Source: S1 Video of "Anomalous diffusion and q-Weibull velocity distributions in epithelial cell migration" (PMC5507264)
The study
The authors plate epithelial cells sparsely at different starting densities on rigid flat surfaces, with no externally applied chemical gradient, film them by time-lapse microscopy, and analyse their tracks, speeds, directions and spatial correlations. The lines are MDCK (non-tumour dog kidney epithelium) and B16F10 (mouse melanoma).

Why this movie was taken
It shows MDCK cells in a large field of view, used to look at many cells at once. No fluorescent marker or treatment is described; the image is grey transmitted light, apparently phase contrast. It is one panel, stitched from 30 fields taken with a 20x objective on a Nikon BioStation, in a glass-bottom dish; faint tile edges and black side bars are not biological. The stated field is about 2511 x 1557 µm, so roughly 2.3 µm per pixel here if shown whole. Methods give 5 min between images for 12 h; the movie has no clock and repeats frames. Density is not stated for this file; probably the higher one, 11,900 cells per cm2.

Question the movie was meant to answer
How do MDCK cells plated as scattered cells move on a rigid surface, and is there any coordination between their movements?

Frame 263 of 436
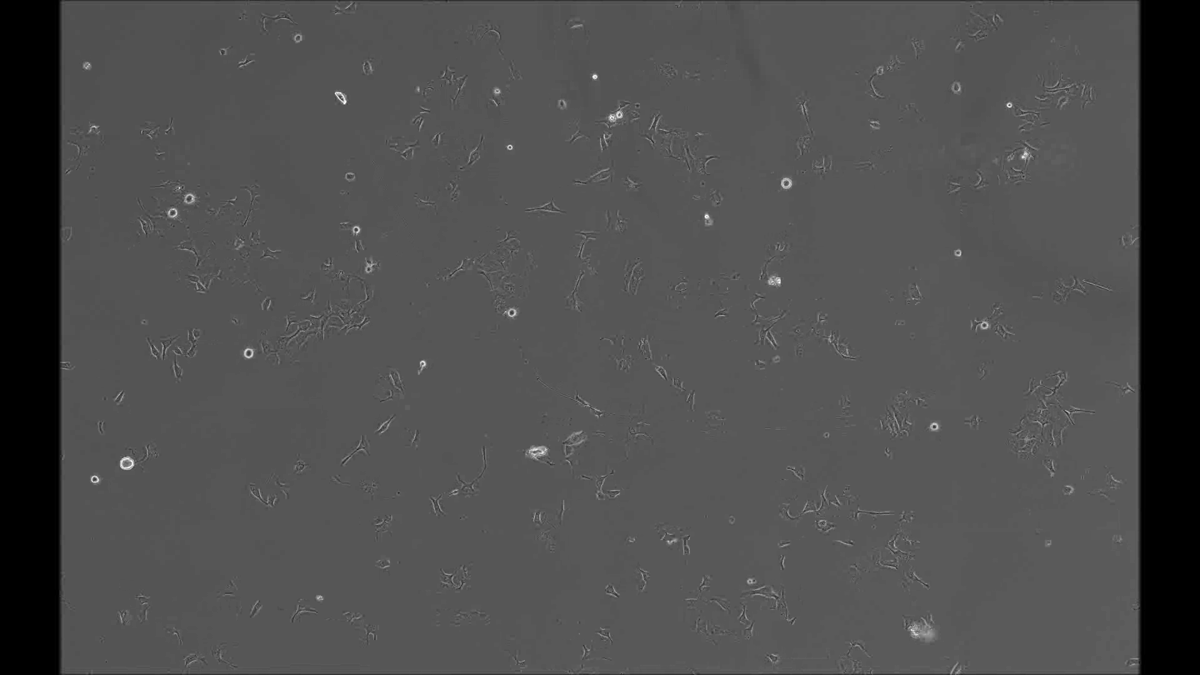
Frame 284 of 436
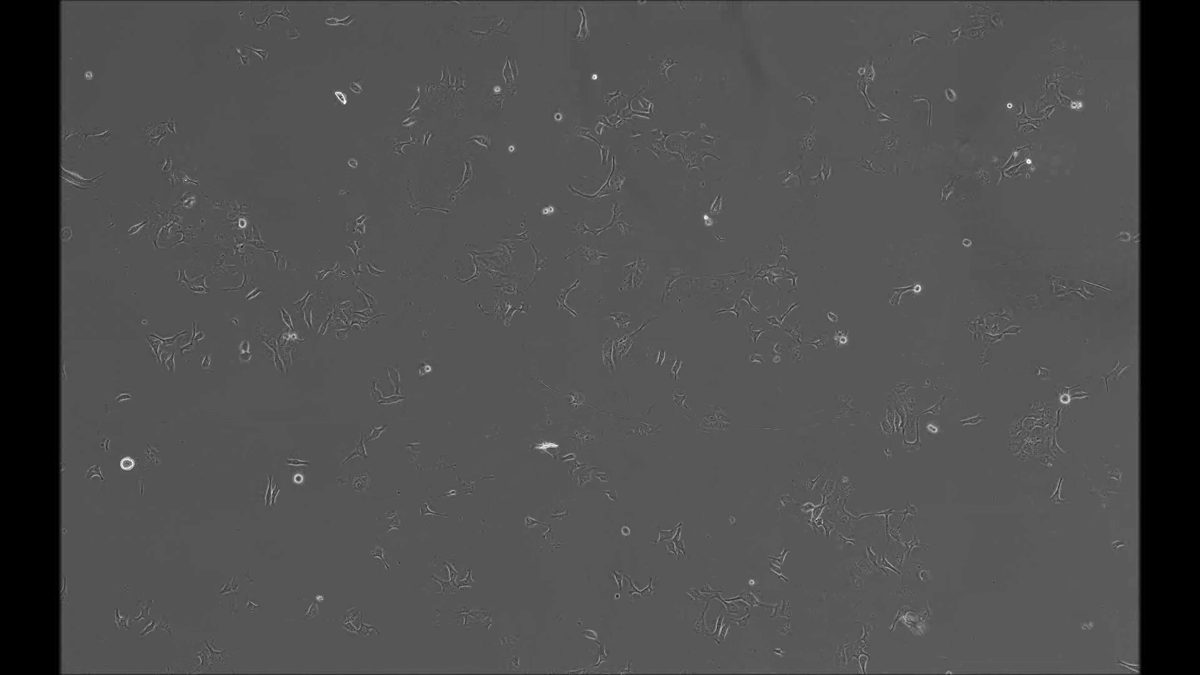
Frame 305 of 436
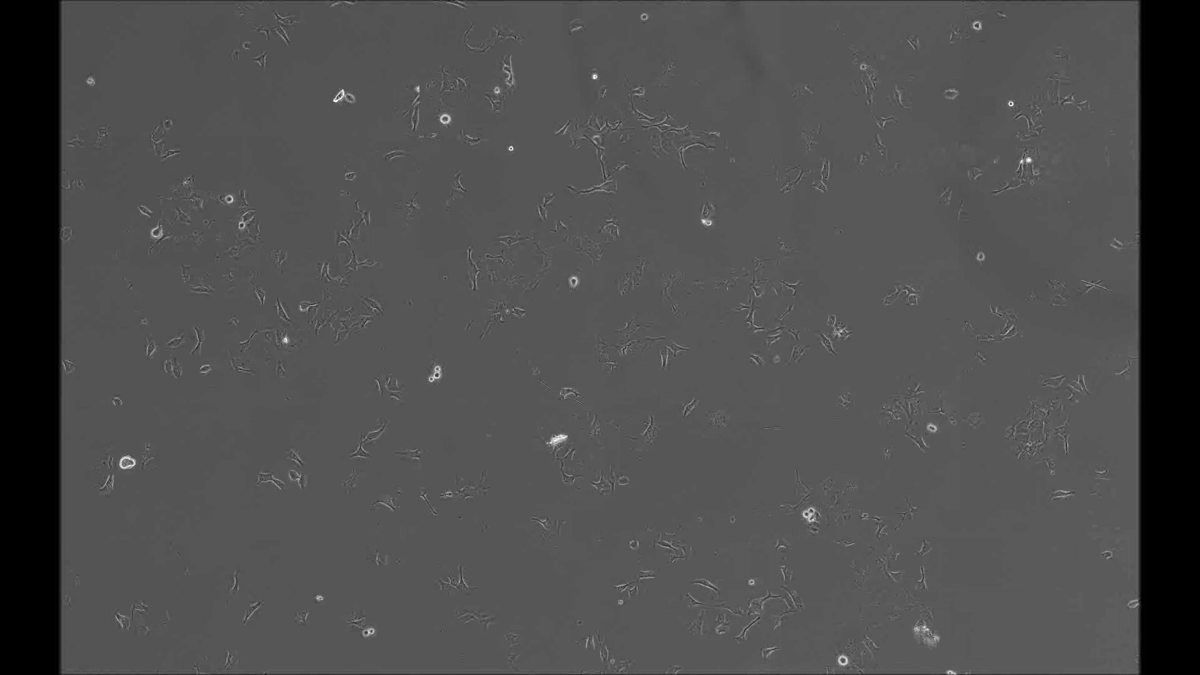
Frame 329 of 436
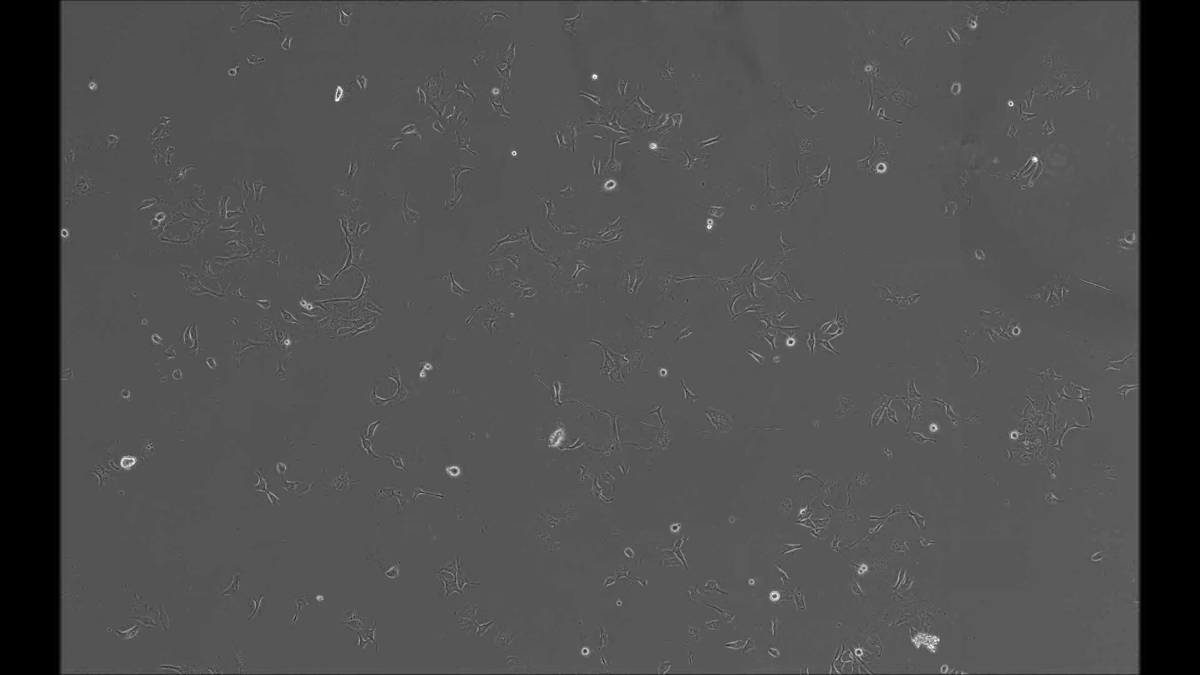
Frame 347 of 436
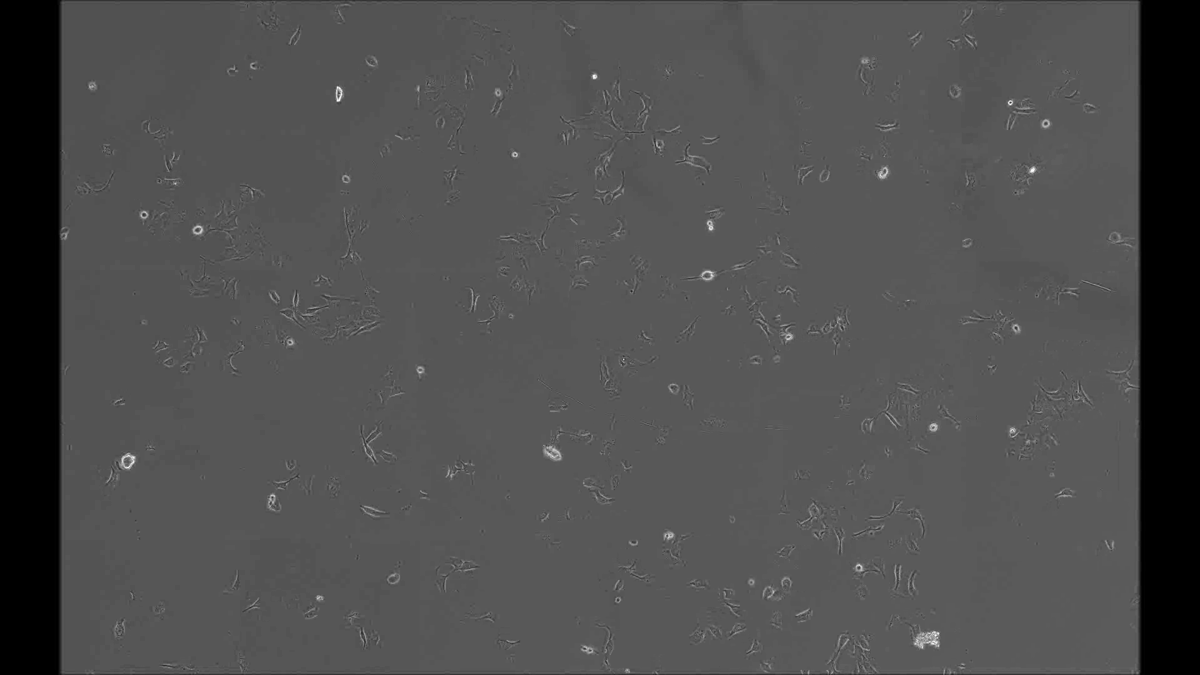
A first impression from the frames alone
A doublet reverts to one sphere and stays round for about 4 h in one place. Seen: a compact cell rounds up between frames 248 and 260. It is a clear doublet at 273 and 284, an oval at 297-310, and a single bright sphere from 322 to 413, hardly moving. It is not evident as a sphere at 421, and a very bright, elongated body lies about 20 µm away at 434. Known: furrow regression gives a binucleate cell, which would normally respread. Inference: cytokinesis failed and the cell did not rebuild adhesion. This differs from the far-left doublet in the notes, which merged and then respread. The long round phase could be mitotic arrest, a dying cell, or one daughter riding on the other; the bright body at 434 could be a second furrowing attempt. Two possible cytokinesis failures in one small movie also raise the question of tetraploidy or light stress in sparse cells.

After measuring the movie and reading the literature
A failed division left one long-rounded cell
One isolated kidney cell rounded up, pinched into two, then slid back into a single ball of its original size and sat unspread for about four hours before apparently flattening again, which looks like a failed division, although nuclei cannot be seen.

The needed proof, two nuclei in one cell, cannot be obtained from this unlabelled movie, and no control movie exists: the only other one is a simulation. What follows is one cell, 1 of 50 listed sphere-to-doublet events.

Seen: near x 933, y 426 a flat MDCK cell rounds up at 256, furrows at 274, shortens as an oval, and is a single sphere from 319 to 415. At 5 min per distinct picture the sphere lasts about 160 min and the unspread period after furrowing 240 min. The usual time from doublet to loss of brightness is 25 min (IQR 17.5-35), and this is the longest of the list. Rounding before the furrow took an ordinary 30 min.

Size is the main test. The late sphere has 1.02 times the mother's area. Objects left round after three other divisions have 0.54-0.55, and one lobe would give a median 0.65 (45 events). The short axis widened as the long axis shrank, and no second bright object appears. So the two lobes most likely merged.

Against this, summed brightness dipped and recovered, and the sphere's centre brightened, unlike the mother's, so a height or focus change remains possible. The far-left doublet, which also became one round object and respread, has a ratio of only 0.77; it supports the kind of event by shape but not by size. A steady round object elsewhere shows that constant size does not prove life.

Two parts of the first interpretation change. Adhesion was probably rebuilt: the halo vanishes at 416-418 and a long flat cell occupies the spot by 427-433, but 418-424 are poorly encoded, so identity is about 75% likely. The bright body at 434 is one distinct picture following a flat cell, not evidence of a second furrow. Apparently the same cell rounded briefly at about 160, 187 and 238 before its mitosis. Weak attachment is therefore a plausible cause of the long round phase, but untested.

The paper does not report this. Its tracking excluded divided and dead cells, and its MDCK Figs 6-8 and the S1 PDF concern motion. Late furrow regression is well known in fibroblasts on soft gels, detached or re-attached cells, spheroids and hepatocytes. What remains new is small: merging while still round, then a long stay as a sphere, in one untreated MDCK cell. Nuclear and membrane markers would settle it.

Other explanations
1. Doublet turned on end, one daughter over the other (12%). Predicts about 0.65 of mother area (lobe disc, n=45); 1.02 measured, and the short axis widens. For: bright, changing centre; a blurred upper daughter could enlarge the disc.
2. One daughter left, or a different cell (3%). Against: continuous pictures, no second object, ratio 1.02 rather than 0.54-0.55. A neighbour passes beside it at 316-328 and moves off.
3. Dead or dying after furrowing (5-10%). Against: stable size for 160 min, no fragments, apparent respreading. For: immobility; if the respread cell is a neighbour, loss of the sphere at 416 could be detachment. The only new long-lived bright object within 150 px at 416-430 is small (39 px) and about 115 px away, so drifting off in focus is unlikely; floating out of focus is not excluded.
4. Mitotic arrest (under 3%): the furrow followed a normal 30 min.
5. Second furrowing at 434 (under 5%): one distinct picture, directly after a flat cell at 433; no furrow resolved.
6. Light stress or tetraploidy: no control and no nuclear label, so untested. Most listed events finished quickly (median 25 min).

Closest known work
Nearest opened: PMC4571092 (passages): 5-min time-lapse of fibroblasts; on soft gels presumptive daughters stay joined by a midbody, then fuse and become binucleate. Same: late furrow regression. Differs: fibroblasts and soft gel, against MDCK on a rigid dish.
PMC6702736 (passages): detached normal fibroblasts stay bi-lobed up to 25 h; some regress and become binucleate after re-adhesion. Differs: here lobes merge within about 70 min while still round.
PMC5438690 (passages): in a spheroid, an anaphase cell's daughters rotate and give a unique round cell by about 50-64 min; very like 274-319, but in 3D.
PMC3741384 (passages): suspended GD25 cells, about 19% binucleate on re-attachment against 9% in freshly isolated mitotic cells.
PMC11090133 (passages): hepatocyte organoids, 5-8% of M phases end binucleate by late regression with normal timing.
PMC5823655, PMC5058720: search abstracts only.
Left as new: only the setting and timing, one untreated MDCK cell that stays a sphere about 160 min after merging. No MDCK report of this was found in 7 searches, which match titles and abstracts only.

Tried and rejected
Repeated frames removed, 145 distinct pictures kept. Drift: fixed particle SD 0.1-0.2 px. Lone-daughter and stacked readings tested by size against other divisions. Escaping daughter and drifting-away sphere searched for. Dead from the start: rejected, since it was a flat cell that furrowed. Common to all divisions: rejected. The claim of two equally good failures was dropped: the far-left ratio is 0.77, so it is kept only as a shape-based candidate. A failure rate is not given, because the 50-event list contains at least 2 non-divisions, one early false doublet call and unscorable doublets. Could not be run: nuclear count, viability, light-dose control.

